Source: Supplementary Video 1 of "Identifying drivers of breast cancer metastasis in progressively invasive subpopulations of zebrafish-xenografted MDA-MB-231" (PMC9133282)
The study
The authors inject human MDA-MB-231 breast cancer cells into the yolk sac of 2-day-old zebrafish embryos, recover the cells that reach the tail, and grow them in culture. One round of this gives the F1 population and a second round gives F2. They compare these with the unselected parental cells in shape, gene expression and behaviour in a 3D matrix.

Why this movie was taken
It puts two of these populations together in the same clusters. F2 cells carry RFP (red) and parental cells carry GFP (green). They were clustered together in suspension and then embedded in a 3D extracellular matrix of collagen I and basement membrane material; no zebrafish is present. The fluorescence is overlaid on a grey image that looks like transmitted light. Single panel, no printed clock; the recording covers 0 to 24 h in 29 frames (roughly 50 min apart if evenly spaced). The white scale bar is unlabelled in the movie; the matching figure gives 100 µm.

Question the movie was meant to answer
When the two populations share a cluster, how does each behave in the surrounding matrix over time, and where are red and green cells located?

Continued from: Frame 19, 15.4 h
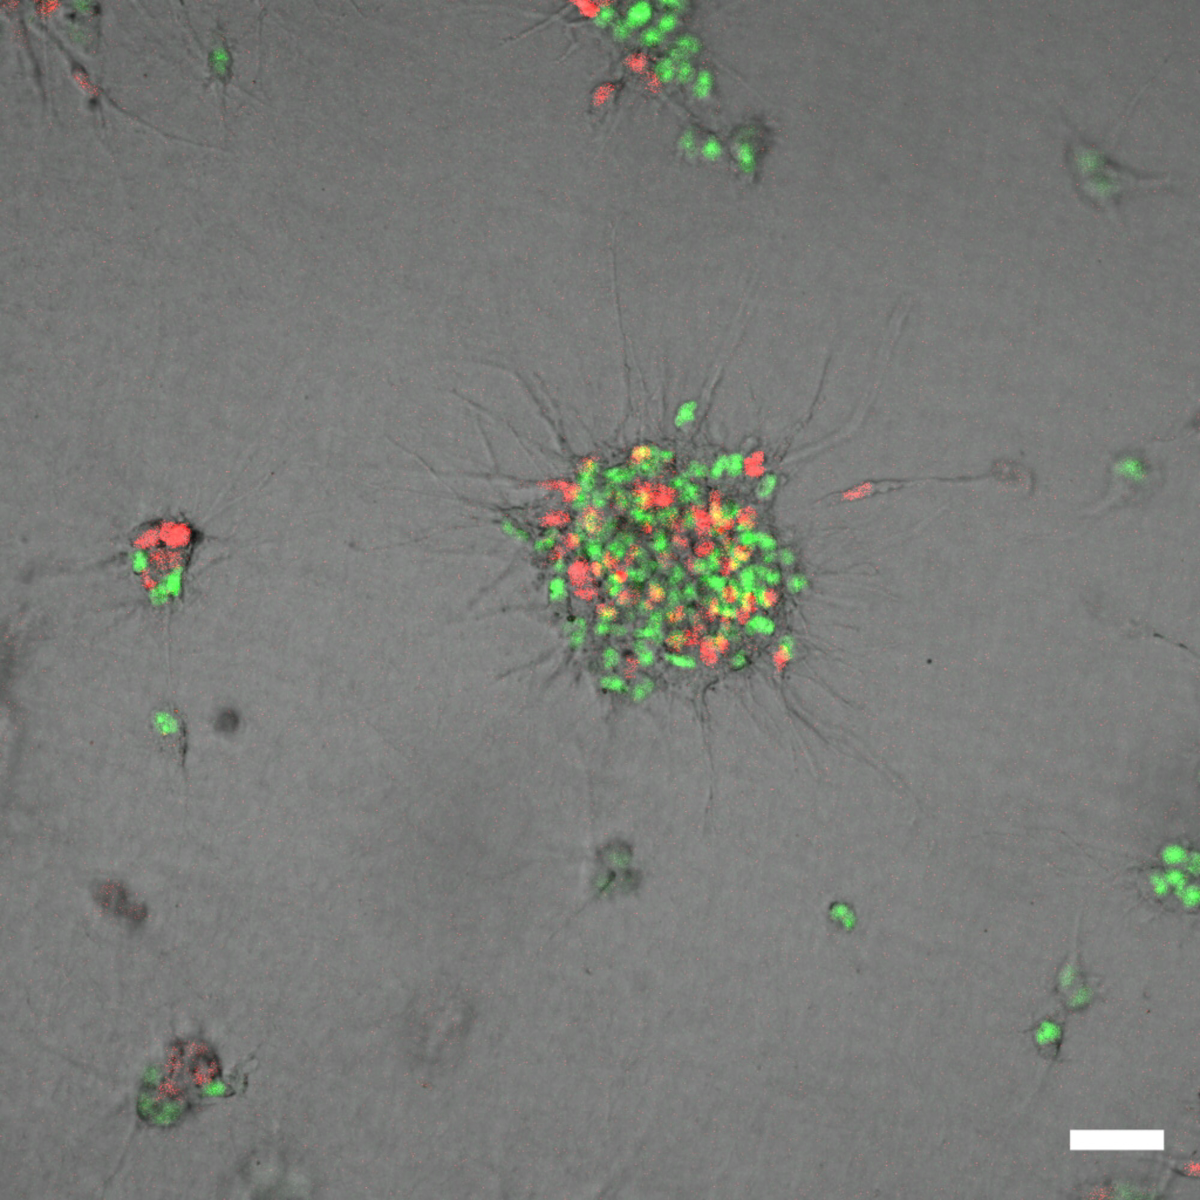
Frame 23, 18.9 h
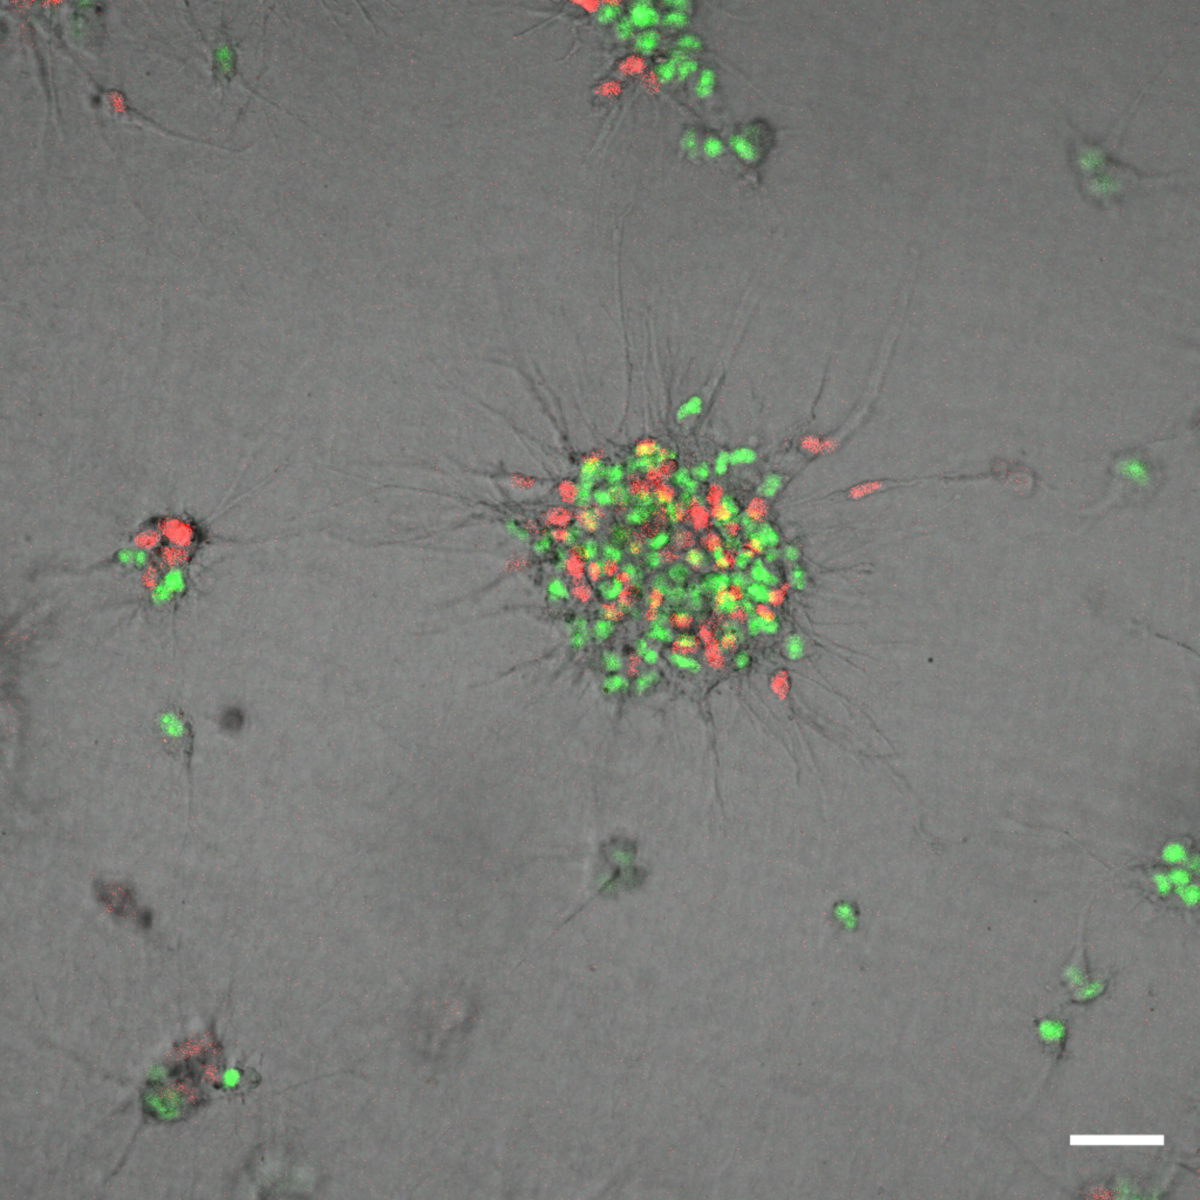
F2 cells now supply the new departures from the main cluster, while parental cells near the rim largely hold position. At the shoulder near the original leader, an F2 cell stretched outward until about 17.1 h, then its label jumped roughly 40 µm by 18.0 h, nearly matching that leader's early run. It now lies at the base of a long extension whose tip has also advanced. This burst probably means its nucleus cleared a tight spot and actomyosin pulled it forward; its two-lobed label could reflect nuclear squeezing.

On the opposite bundle, another F2 cell moved about 25 µm clear of the core, and below it a dim F2 cell emerged some 35 µm from the rim. The lower-rim F2 cell slid farther off, mostly before 16.3 h, leaving its parental neighbour behind. The bundle and lower-rim cells then stalled, and the original leader barely moved, so invasion near the cluster is stop-and-go. In the upper corner group, however, the F2 cell travelled another 40 µm along its process.

The separated parental cell gained under 10 µm. The F2 bias is strengthening, but departures remain few and the core stays mixed. Processes now appear to bridge the main cluster and the F2-parental group, perhaps along shared, tensioned collagen.

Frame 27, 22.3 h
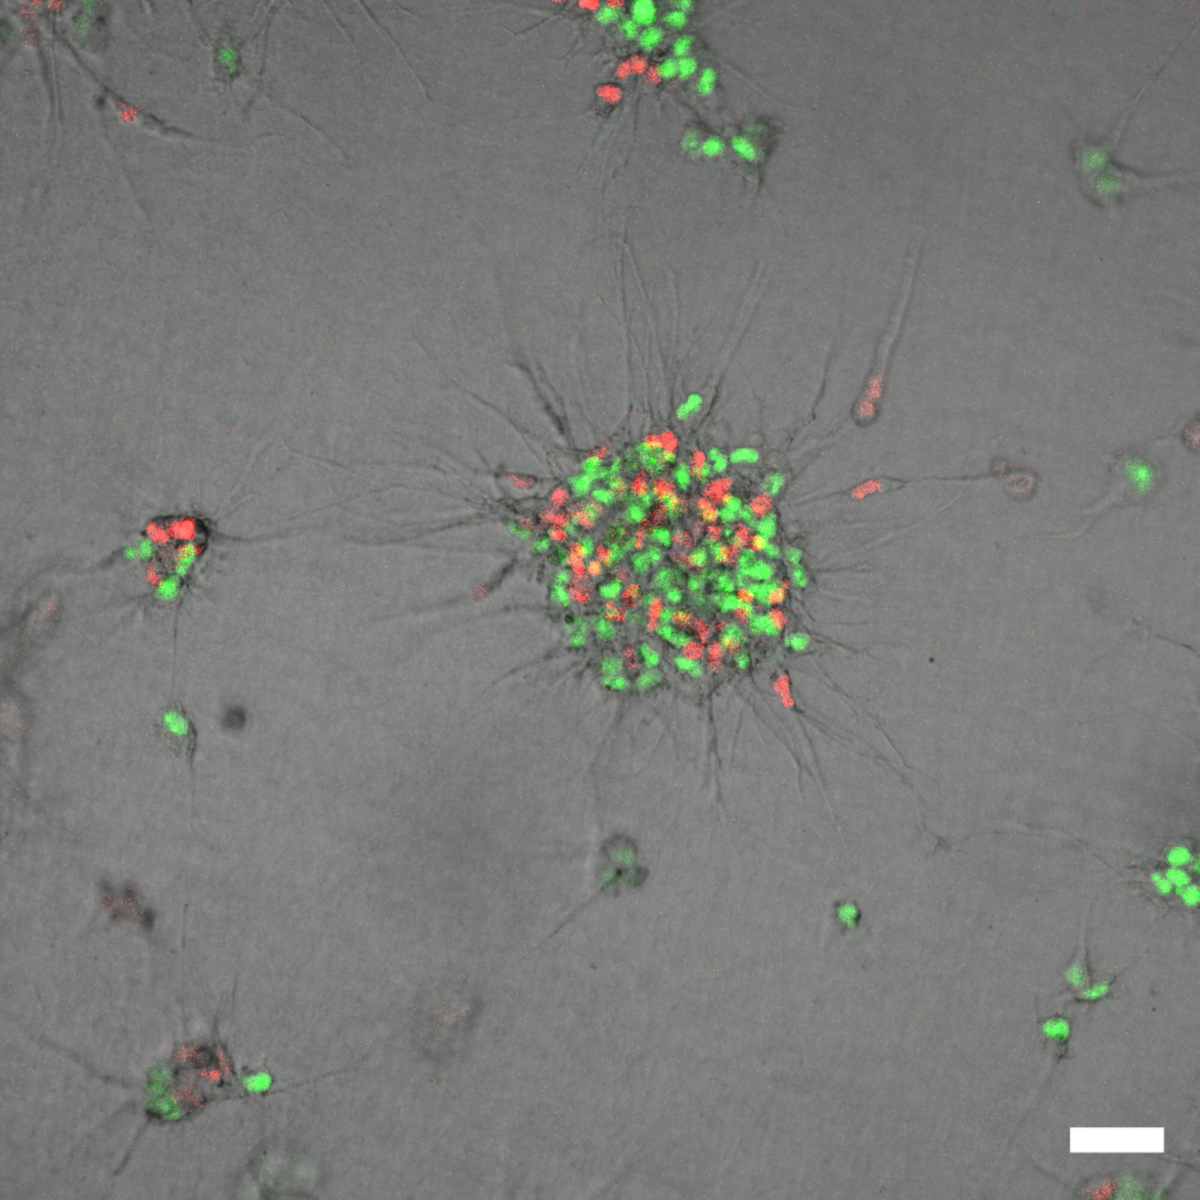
The later-departing F2 cell is now breaking clear of the cluster by drawing its body up behind an established protrusion. Its label moved outward about 75–80 µm, at roughly 15–35 µm/h without a stall, while the process tip gained only about 10 µm. Its rear is now rounded and free, as expected if a front gripping matrix through integrins holds while actomyosin contraction and rear de-adhesion bring the body forward. This is strong evidence that the cell owns that process.

Another F2 cell crept some 45 µm outward on the opposite side along a thickening process, though it is dim and partly out of focus. The original leader stayed stalled, and the lower-rim F2 cell mainly stretched outward.

Near the main cluster, the separated parental cell did not advance. In the lower mixed group, however, a parental cell moved about 25 µm out by 20.6 h, then paused. Parental cells can therefore leave too; the F2 bias is one of degree, and the main core remains mixed.

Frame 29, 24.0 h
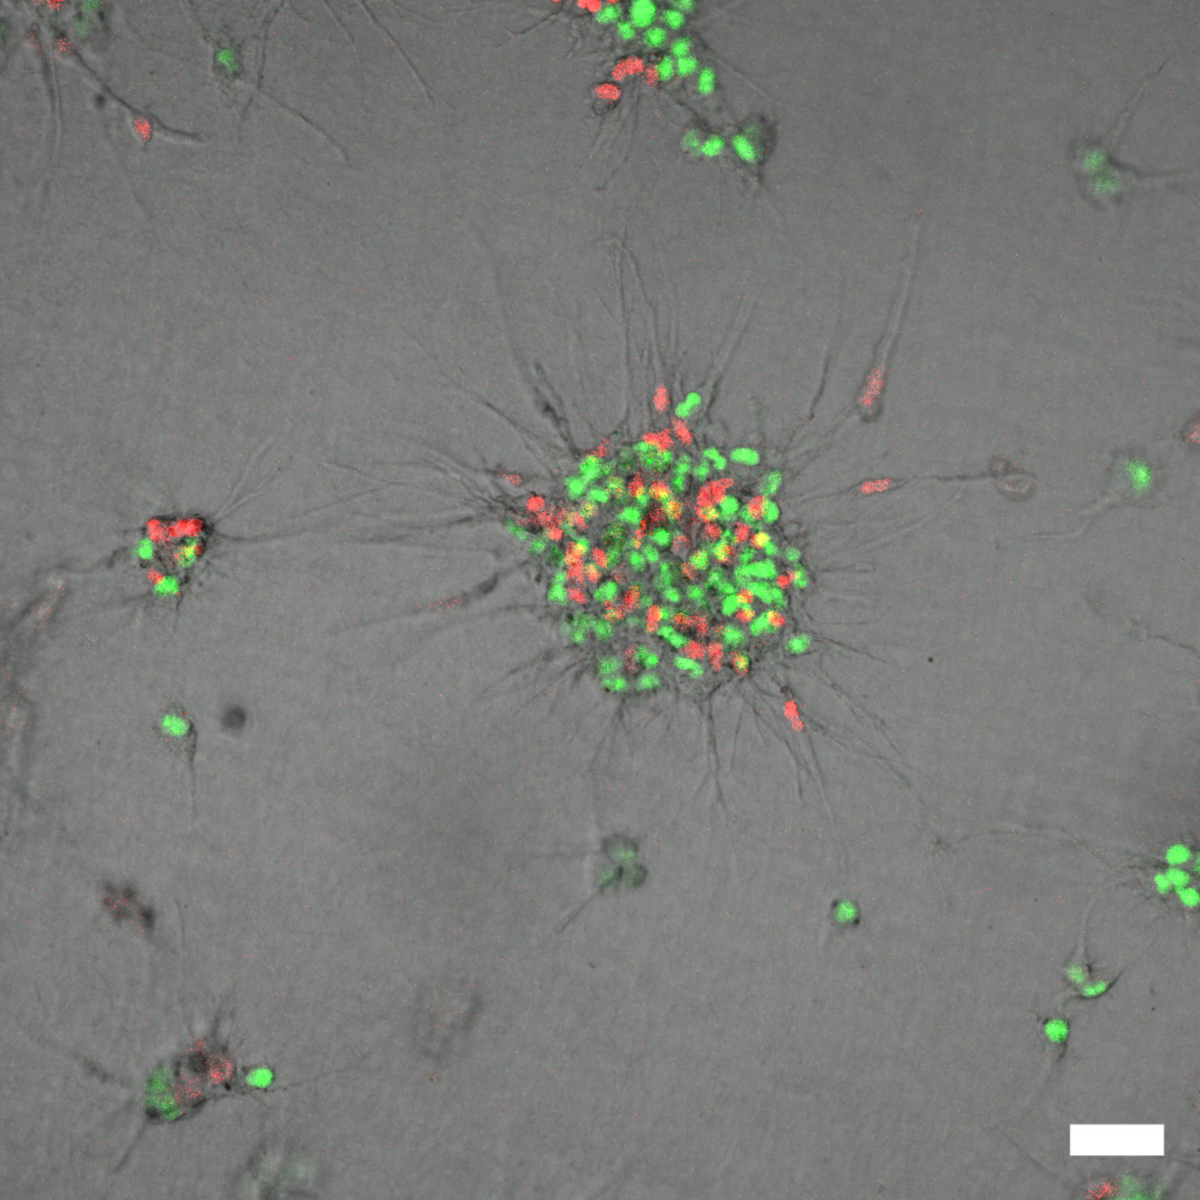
F2 cells are still leaving the main cluster as the recording ends, and at the upper rim one catches up with the parental cell that separated hours ago. That F2 cell moved about 45 µm outward, faster in the second half, among processes already reaching into the gel, while the parental cell beside it stayed put. A second F2 cell moved about 35 µm toward the gap it left, possibly using the same aligned matrix. In the upper corner group, too, a second F2 cell has come to the base of the process along which the first continues, so F2 cells may reuse each other's paths. A difference between the cells in protrusion, adhesion turnover or contractility could explain the contrast with the parental neighbour, but a cell caught in a stall would look the same.

The lower-rim F2 cell resumed, advancing about 30 µm, and the dim F2 cell opposite gained a similar distance. The original leader crept only about 10 µm, and the later leaver mainly lengthened its process, consistent with alternating reach and pull.

Overall, F2 label is only about a third of the core, yet F2 cells predominate among the invaders: five lie roughly 25–140 µm clear, against two parental cells about 20 µm out. Parental cells show no clear following and the core remains mixed. This is one focal plane with few leavers, and the molecular cause is not shown.

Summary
Parental and F2 cells shared a compact, mixed cluster at 0 h and then invaded the gel by reaching first and moving their bodies later. By 2.6 h thin extensions ringed the rim, and by 6.0 h the longest reached about 125 µm while cell bodies stayed behind. From 8.6 h bodies edged outward. Between 10.3 and 12.0 h an F2 cell ran along a long pair of extensions at about 40 µm/h on average, while a parental cell separated more slowly and then nearly stopped. Further F2 cells left from about 15 h, including one that followed an established process well clear of the cluster by 22.3 h. In a separate corner group an F2 cell advanced about 145 µm along its process between 8.6 and 24 h. Movement near the main cluster alternated between bursts and stalls. This fits integrin-anchored protrusions, with actomyosin then pulling the body and nucleus through tight matrix, although none of these molecules was imaged. By 24 h several F2 cells surrounded a broadened core in which both populations remained intermingled.

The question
The movie answers the question partly. Both populations build processes and can leave, but F2 cells supply most departures from the main cluster and travel farther. The 12.0 h frame shows the first F2 runner beside a slower parental leaver. At 24.0 h five F2 cells lie about 25–140 µm clear of the core, against two parental cells about 20 µm out, although F2 label is only about a third of the core and less of its edge. Parental cells held most of the rim from the start, so starting position does not explain the bias. Stable differences in invasiveness can be selected from this line by other routes (PMC3156115, PMC5356591). The core does not visibly sort, and parental cells do not clearly follow F2 leaders. The bias rests on few leavers in one focal plane, many processes have no identified owner, and no label swap excludes a reporter effect.

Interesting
First, processes apparently join the main cluster to the F2-parental group by 18.9 h and persist at 24.0 h. The groups may pull on shared collagen and build tracks between them. I am moderately sure of the alignment, less of true contact. Reflection imaging of collagen with a membrane marker, then laser cutting, would test for tension.

Second, extensions often precede body movement by hours, and bodies then move in bursts. Passage of the nucleus may limit invasion; in MDA-MB-231 cells in tight collagen, MT1-MMP is delivered ahead of the nucleus to open the way (PMC6015082). The delay is well supported, its cause here a guess. Nuclear and lamin markers, varied pore size, and protease or myosin inhibition would separate the possibilities.

Third, the small cluster attached at 0 h is engulfed rather than drawn in: its outer cells stay almost in place while the main core spreads across the gap by about 12 h and widens from about 210 to 285 µm. Meanwhile the GFP-positive area in the core doubles, while the RFP-positive area changes little after about 6 h. Parental division, brighter GFP, and F2 cells leaving the plane could all contribute. Three-dimensional tracking with nuclear markers, with proliferation inhibited, would help.

